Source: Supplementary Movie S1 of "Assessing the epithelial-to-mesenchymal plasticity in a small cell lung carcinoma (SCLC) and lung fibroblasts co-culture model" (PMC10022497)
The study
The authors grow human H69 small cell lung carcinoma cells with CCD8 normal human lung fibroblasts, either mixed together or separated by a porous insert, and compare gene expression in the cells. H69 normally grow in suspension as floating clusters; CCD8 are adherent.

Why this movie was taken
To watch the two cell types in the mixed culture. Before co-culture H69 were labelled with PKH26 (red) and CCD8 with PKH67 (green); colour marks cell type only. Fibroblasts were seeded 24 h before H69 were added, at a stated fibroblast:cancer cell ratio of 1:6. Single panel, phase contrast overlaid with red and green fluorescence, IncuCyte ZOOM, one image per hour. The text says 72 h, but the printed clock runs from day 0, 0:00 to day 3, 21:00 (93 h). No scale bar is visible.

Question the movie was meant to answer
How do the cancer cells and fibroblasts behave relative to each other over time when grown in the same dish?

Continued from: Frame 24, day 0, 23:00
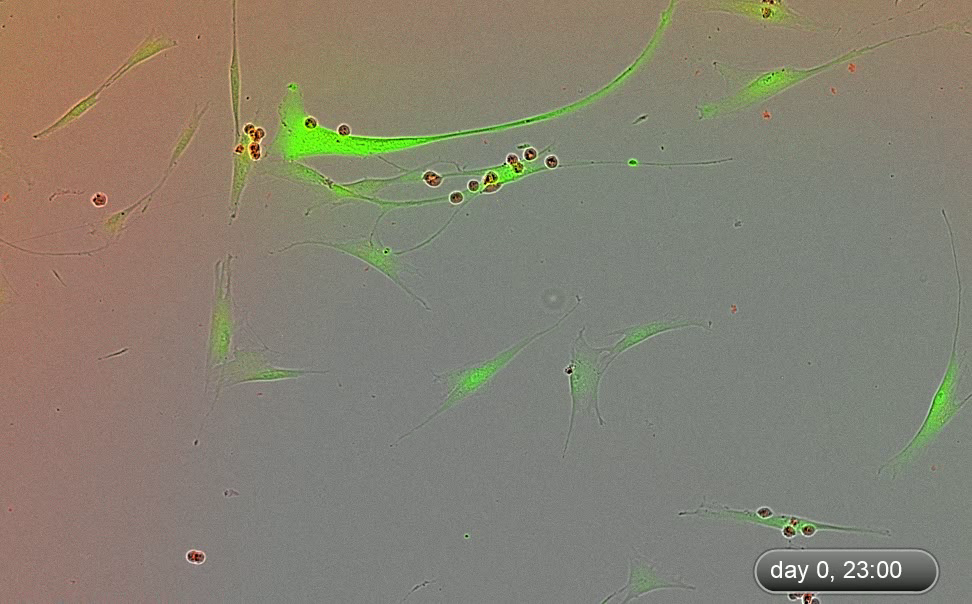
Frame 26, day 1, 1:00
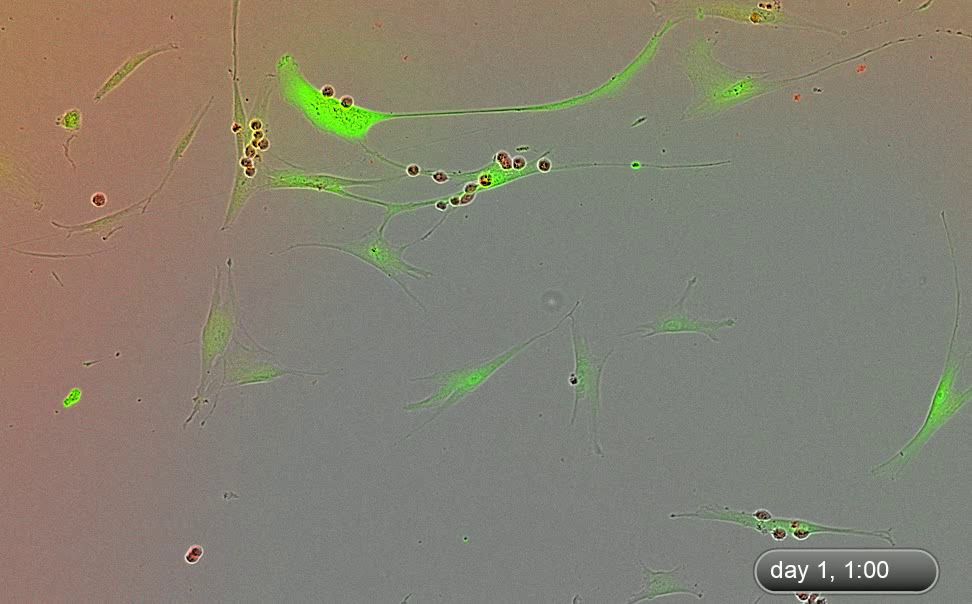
The giant CCD8 fibroblast is contracting forward without extending its front. Its lower front corner lets go and the body collects into a smooth mass, while the trunk drains to a thin strand with a thick remnant behind. Myosin contraction against a still-anchored tail would explain this. Its two H69 cells draw together, supporting passive carriage.

On the neighbour's upper branch, the large H69 object is stretched into a doublet at 0:00 and pulled into two cells by 1:00. Two touching cells already lay here at 21:00–22:00, so this is an overlapped pair drawn apart, not a division. The lower row now strings outward from the cell body, so the earlier gathering was reversible. The first cluster likewise opens into about seven cells along its fibroblasts, through unpacking, arrival or division.

Elsewhere, of two end-to-end fibroblasts, the upper is replaced at 0:00 by a compact, ruffled body beside a short spindle, as recent daughters would look; the lower rounds by 1:00. A two-lobed, strongly PKH67-positive body drifts in, probably a detached or dying fibroblast or its fragments. The fibroblast bearing the granular body parts from one neighbour and touches another.

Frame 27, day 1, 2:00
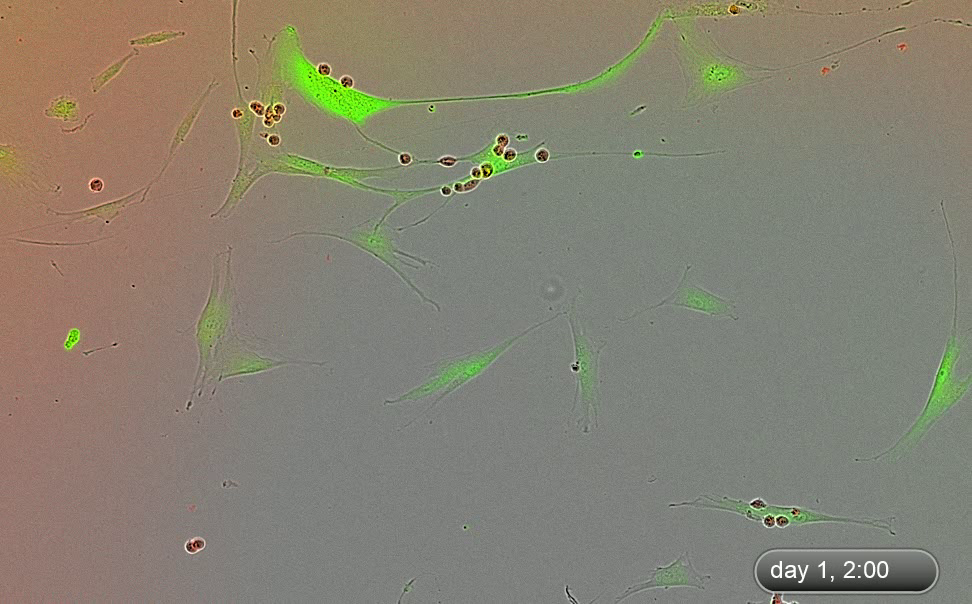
The giant CCD8 fibroblast has resumed forward extension: its front lengthens while the thin trunk still tethers it. Its two H69 cells advance similarly with the body margin, consistent with passive carriage. Beside it, most of the first H69 cluster shifts sideways again, onto the fibroblast bordering the giant, while one cell stays on the original process. Competing attachments to the two fibroblasts, pulled apart as they reshape, could explain this.

On the neighbour's upper branch, two H69 cells move in opposite directions. The inner one stretches into a spindle along the strand, probably under adhesion-coupled tension; its partner slips toward the giant. The lower row edges inward.

A fibroblast below loses contact with one slender process, leaving a free tip.

The fibroblast that rounded at 1:00 flattens again as one ruffled body; earlier mitotic cells here also re-spread like this before two daughters could be seen, so division is likely but not yet shown. The products of the upper cell's rounding now lie as two short, end-to-end spindles, which completes the picture of a division.

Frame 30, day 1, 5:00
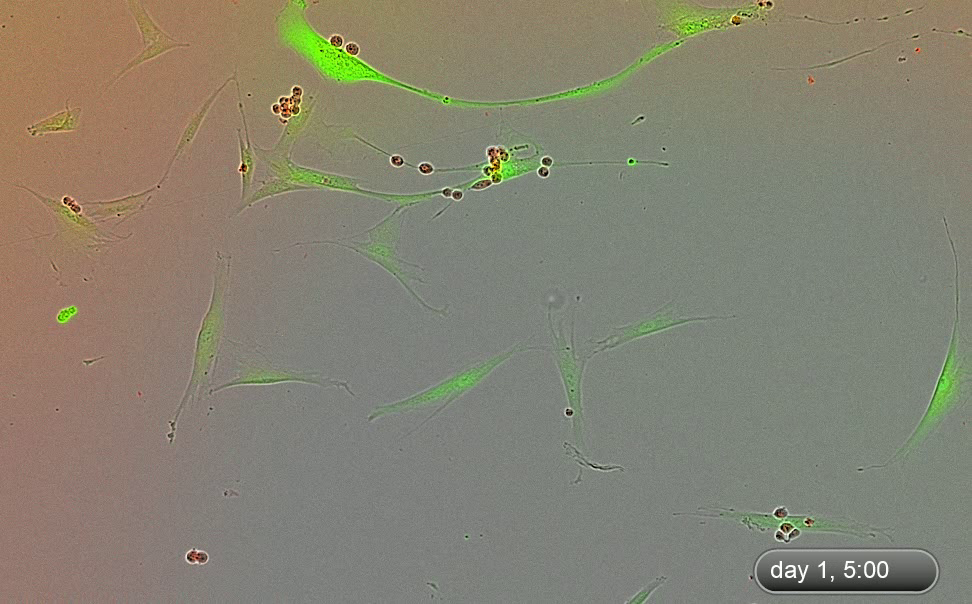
At least two H69 cells have probably divided, both around 4:00. On the giant's neighbour, the single H69 cell on the outer side of the body enlarges slightly by 3:00, then is replaced by two smaller, touching cells at 4:00, with no extra cell seen approaching.

Near the left edge, a spreading fibroblast reaches a solitary H69 cell just as it becomes a touching pair, which then rides on that fibroblast. The pair's total PKH26 signal matches that of the single cell an hour before, so division fits and delivery of a second labelled cell does not. Here the fibroblast closes the distance.

As the giant withdraws, the neighbour's upper strand loses contact with it, and the spindle-shaped H69 cell there rounds up by 3:00. Release of tension would explain this, supporting passive stretching; another H69 cell on the lower branch stays elongated.

The first cluster compacts again, while the cell left behind travels with a slender fibroblast that pulls in its long tail and separates. The giant's thick rear drains into its trunk, evening out its thickness.

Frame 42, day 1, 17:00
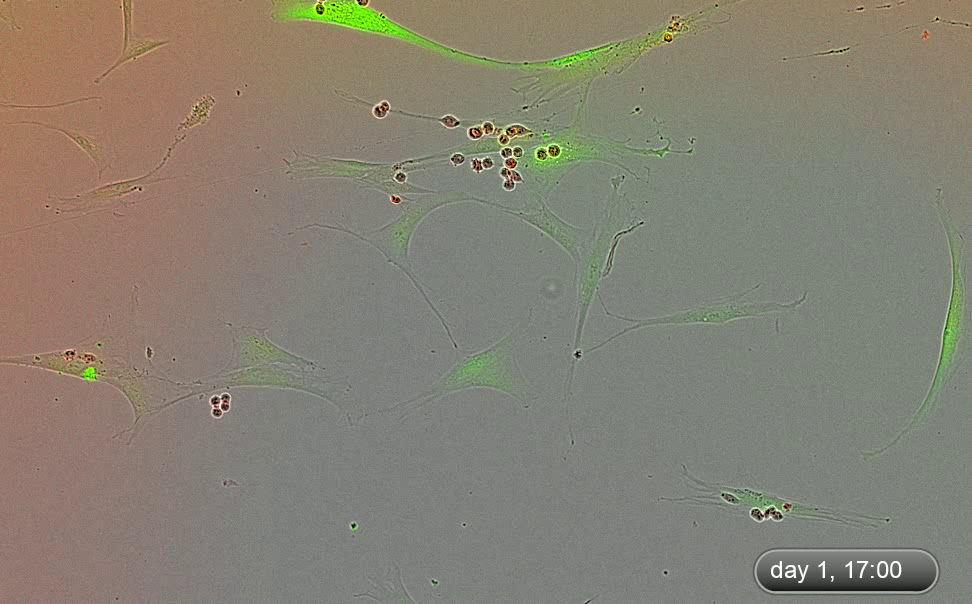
Both cell types are dividing, and H69 numbers rise while fibroblasts pull separate groups together. The first cluster strings out along its process as that fibroblast converges with the giant's neighbour, so by 17:00 the two groups lie side by side. The neighbour spreads forward, leaving most H69 cells at its rear; on its front, one enlarged H69 cell at 11:00 becomes a touching pair by 12:00–13:00, probably a division. The free pair, briefly tipped so that one cell hides the other, becomes three at 12:00 and four by 16:00 while its total PKH26 signal hardly changes: division diluting the dye, not recruitment, and without fibroblast contact. It then shifts abruptly toward a fibroblast, probably by drift.

The CCD8 cell that rounded at 1:00 resolves into two parallel daughters by 8:00. A spindle-shaped one rounds by 7:00, shows a dark bar at 8:00, stays blebbing until 13:00, and two new fibroblasts then spread there: probably a delayed mitosis. Another is a bar-crossed sphere at 16:00 and a granular, blebbing body at 17:00, more like re-spreading after mitosis than death.

The drifting PKH67-positive body lodges on a fibroblast and a dark strand travels with another, supporting nonspecific capture. The giant's "rear" now spreads its own fan, so part of it may be another fibroblast.

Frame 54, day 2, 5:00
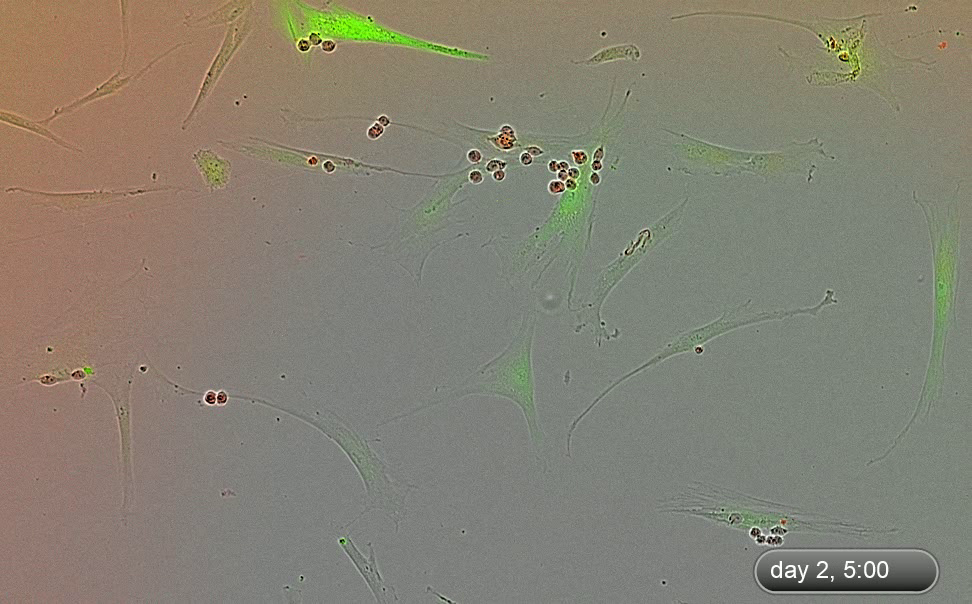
A CCD8 fibroblast has almost certainly divided: at 1:00 it is a large, PKH67-positive sphere crossed by a dark bar, probably its metaphase plate, beside the process holding the captured strand. By 2:00 two joined lobes are spreading, and by 3:00 two fibroblasts lie there, one bearing the strand; the other then joins a third fibroblast that was already nearby. The granular, beaded fibroblast was dividing too, not dying: it is a smooth spindle at 18:00 and two cells with a cleft between them by 19:00.

The giant's neighbour repolarises: H69 cells first line its narrowed flank, then collect at its rear as a new fan spreads away. Others stay on adjoining processes, so reshaping fibroblasts again divide the group.

The giant's thin trunk parts, its tail retracts, and the former "rear" crawls off as a separate, dimmer fibroblast, as suspected.

The free H69 foursome becomes attached to a fibroblast process. From 1:00 it looks like two cells with concentric rings, but its total PKH26 signal does not fall. The two doublets have probably tipped on end, one cell hiding the other, so this is not detachment.

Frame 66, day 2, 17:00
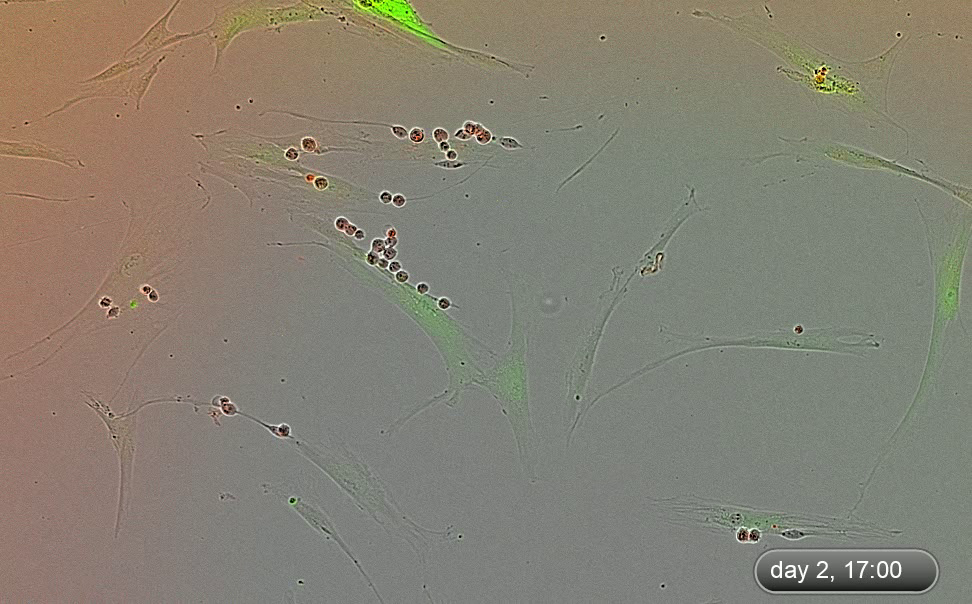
The clearest event is H69 proliferation on a fibroblast: on the leftmost large CCD8 cell, two round H69 cells at 15:00 are each replaced in place by a touching doublet by 17:00. Division fits this better than arrival or pulled-apart overlaps, so growth now adds to the attached population alongside capture.

The giant's neighbour crawls away from its adjoining fibroblasts with a dozen or so H69 cells, abandoning a thin membrane strand that was its tail. The H69 cells line its trailing edge by 13:00, clump, then string along its flank as it elongates and meets another fibroblast; rearward surface flow probably keeps them behind the front. The rest stay on the other fibroblasts' processes.

Several of those H69 cells become spindle-shaped along thin strands; one keeps this form from 9:00 to 12:00, but a round cell lies there at 13:00. This looks reversible, but repeated alignment makes limited active spreading harder to exclude than I suggested.

The former free group shows three cells again by 7:00 and four by 15:00, so its members had been stacked rather than lost. It then splits along its process, with one member stretched where the fibroblast body begins.

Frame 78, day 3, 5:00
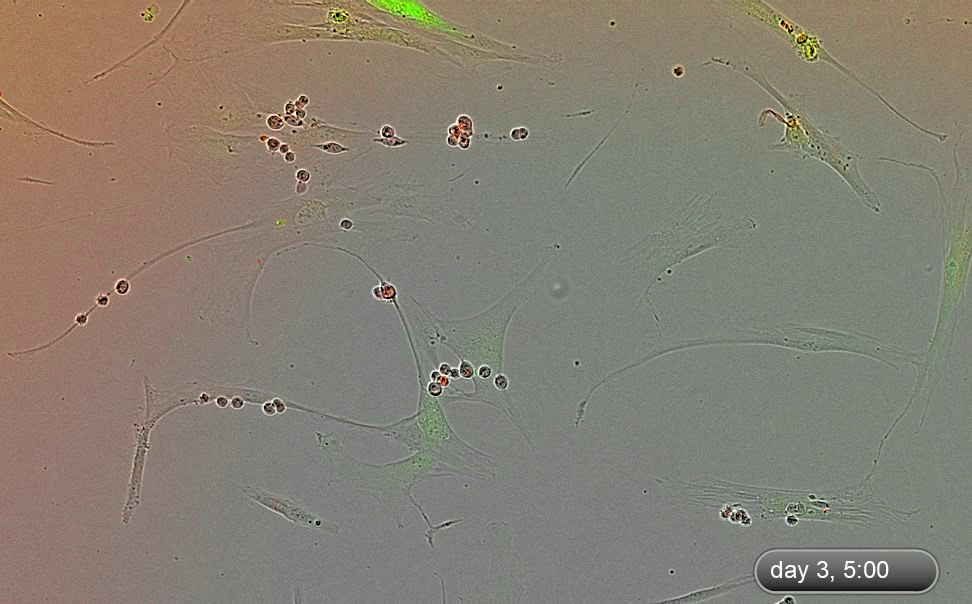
The CCD8 carriers crawl out from under their H69 cells, sorting them along stretched tails. As the giant's neighbour narrows behind its body, its H69 row breaks into groups: several cells gather at the neck and, from 1:00, bridge a process to the adjoining fibroblast, while a small clump stays on the tail. One H69 cell stays behind as that clump moves off, ending over a newly spread fibroblast, a probable handover. The leftmost large fibroblast likewise moves away, stringing its H69 cells along its tail. All four from the earlier divisions are visible at 1:00; afterwards the innermost two overlap as one larger body.

A captured dark strand switches fibroblasts between 20:00 and 22:00, after they touch, so handover is not H69-specific.

The former free group grows from four to five cells by 22:00 on its process, with no arrival seen, and then spaces out. The fibroblast beside it rounds at 21:00 and re-spreads by 23:00; mitosis is possible, but daughters cannot be traced.

The outermost upper H69 cell, spindle-shaped at first, rounds and is a doublet by 5:00, probably a division. Another stays spindle-shaped from 23:00 to 5:00, through sustained tension or limited spreading.

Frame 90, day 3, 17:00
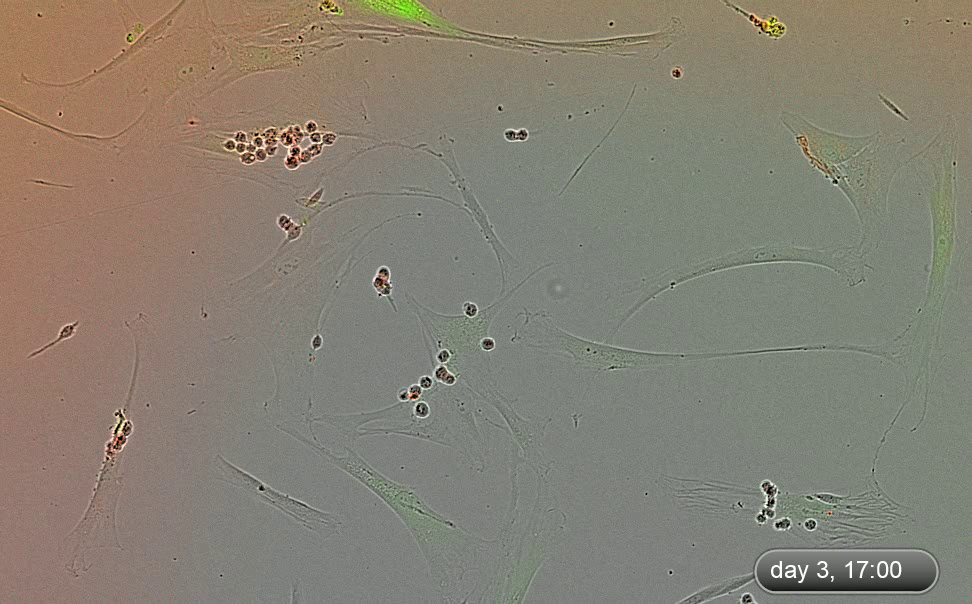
The CCD8 fibroblasts now reel in the tails along which they had strung H69 cells, gathering most attached cells while stranding some. On the upper fibroblasts, which kept the H69 cells that the giant's neighbour left behind, the outlying clump rides inward from 9:00 and joins the main group by 13:00, leaving a doublet behind. The final mass of about twenty cells can largely be explained by merging. Spindle-shaped cells within it become round.

The fibroblast carrying the former free group releases its long trunk between 7:00 and 9:00, and the row bunches on its body as about seven cells, descended at least partly from the original pair. By 15:00 granular, PKH67-positive material lies over the bunch and its outlines blur; debris capture or some cell death could explain this.

The leftmost large fibroblast's tail breaks by 10:00. Two H69 cells recoil toward its body over several hours, probably through myosin contraction, and the outermost stays on a severed fragment. Round at first, that cell is spindle-shaped from 15:00 to 17:00 without an attached fibroblast pulling it, so active spreading gains some support, although residual tension in the fragment could suffice.

The two PKH67-bright fibroblasts separate, stringing H69 cells between them and later stranding a small clump on a broken process.

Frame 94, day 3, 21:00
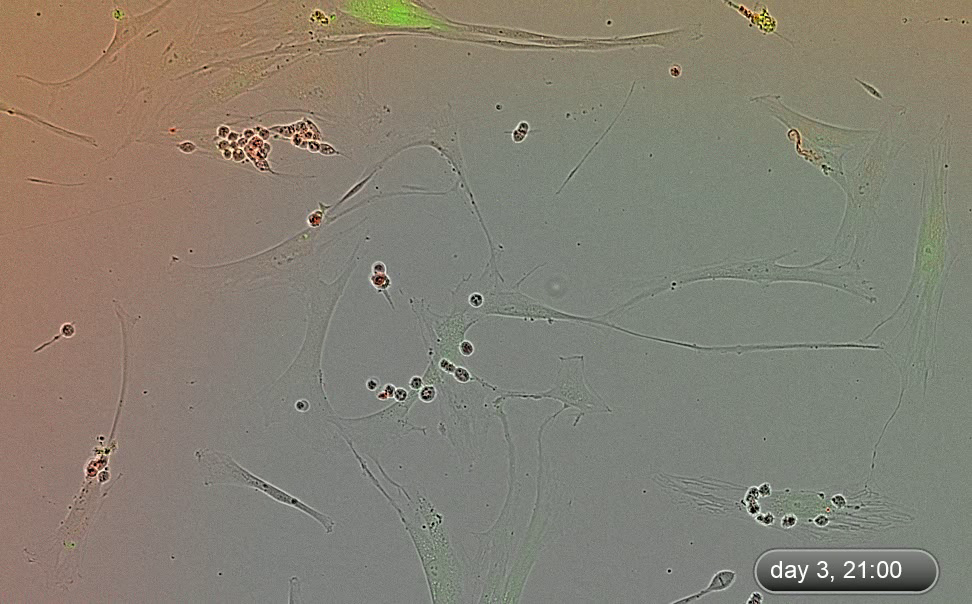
The CCD8 fibroblasts keep remodelling the H69 groups to the end, so gathering is reversible. The main mass of about twenty cells sheds one outlier by 19:00 and opens into two clumps by 21:00, probably because its carrier stretches beneath it; little cell gain is needed.

H69 shape is again reversible. By 18:00 a fibroblast process lies along a spindle-shaped H69 cell, which then lengthens and thins along it. The cell that became a spindle on the severed fragment shortens by 19:00 and is round by 20:00, so its spreading, active or passive, did not last. On the rightmost carrier one spindle-shaped H69 cell rounds while a round one becomes pointed at 18:00, so there is no shared trend.

Two overlapping fibroblasts part, each keeping its H69 cells. The long-tailed fibroblast advances until its front meets another carrier's H69 cell, a possible handover. Near the lower edge a fibroblast draws into a lemon-shaped body crossed by a dark line, possibly entering mitosis.

Over the whole movie, H69 cells mostly stay round and attached and multiply about fourfold in view, while the fibroblasts capture, carry and redistribute them. The stranded doublet merely rotates.

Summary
The motile, adherent CCD8 fibroblasts redistribute H69 cells, which mostly stay round and show little clear migration of their own. At day 0, 0:00, sparse fibroblasts share the dish with single H69 cells and small clusters, about 15 in view. Over the next hours, fibroblasts reach H69 cells, draw some toward their bodies and carry them; by 9:00 several fibroblasts bear groups. Adhesion survives extensive reshaping, while contraction, tail release and probably surface flow move the attached cells. From about 16:00 to 20:00 on day 0, the giant fibroblast and its neighbour pull apart and divide their H69 cells, so H69–H69 contacts yield more readily than attachment to fibroblasts. By the end about 60 H69 cells are in view, through capture and clear proliferation: the free pair becomes three, then four, on day 1 while its total PKH26 signal stays the same, and reaches about seven on day 3. Fibroblasts divide repeatedly too: cells round, several crossed by a dark bar, and re-spread, and two daughters appear, sometimes only hours later (for example day 0, 14:00–20:00; day 1, 16:00–19:00; day 2, 1:00–3:00). On day 3, retracting tails gather about twenty H69 cells, then stretching reopens the group; other cells are stranded on membrane strands.

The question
The movie answers this partly. It clearly shows that H69 cells associate with fibroblasts and that fibroblast movement largely determines where they go. Frames from day 0, 0:00–9:00 show capture and carriage; day 0, 16:00–20:00, division of a shared group; day 3, 5:00–21:00, gathering, stranding and reopening. I saw no clear loss of an attached H69 cell back to the medium: the foursome that seemed to drop to two around day 2, 1:00 kept its full dye signal and was four again by 15:00, so its cells had stacked. One free H69 cell is a partial exception to passivity: on day 0, 5:00–10:00 it travels nearly twenty of its own diameters toward a carrier while a nearby cell stays still; drift is likely, crawling possible. The movie does not show whether contact changes H69 growth, fibroblast motility or EMT state, because there is no monoculture, the dyes report origin only, and floating H69 cells may be missed. Hourly images also leave many arrivals and divisions ambiguous.

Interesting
First, fibroblasts also capture an unlabelled granular body and dark strands, and one strand changes fibroblasts. H69 capture may therefore be partly nonspecific stickiness. I am fairly sure of the events, not the mechanism. Inert beads, other suspension cells and blocking of integrins or NCAM would test specificity.

Second, some H69 cells become spindle-shaped along thin processes, then round up. Passive stretching is likely, but limited active spreading remains possible: one cell on a severed fragment elongated at day 3, 15:00 without an attached fibroblast pulling it, and was round again by 20:00. Minute-scale imaging with F-actin reporters in each cell type, plus laser cutting of processes, would separate these.

Third, PKH67 dims in most fibroblasts while the giant cell stays bright as long as it is in view. Dilution fits the many fibroblast divisions, and no division of the giant is seen; it may be senescent or polyploid. I am moderately sure of the difference and unsure of its cause, since the giant's signal is saturated early, most of it leaves the field, and dye loading and thickness also matter. EdU, DNA content and senescence-associated β-galactosidase would test it.

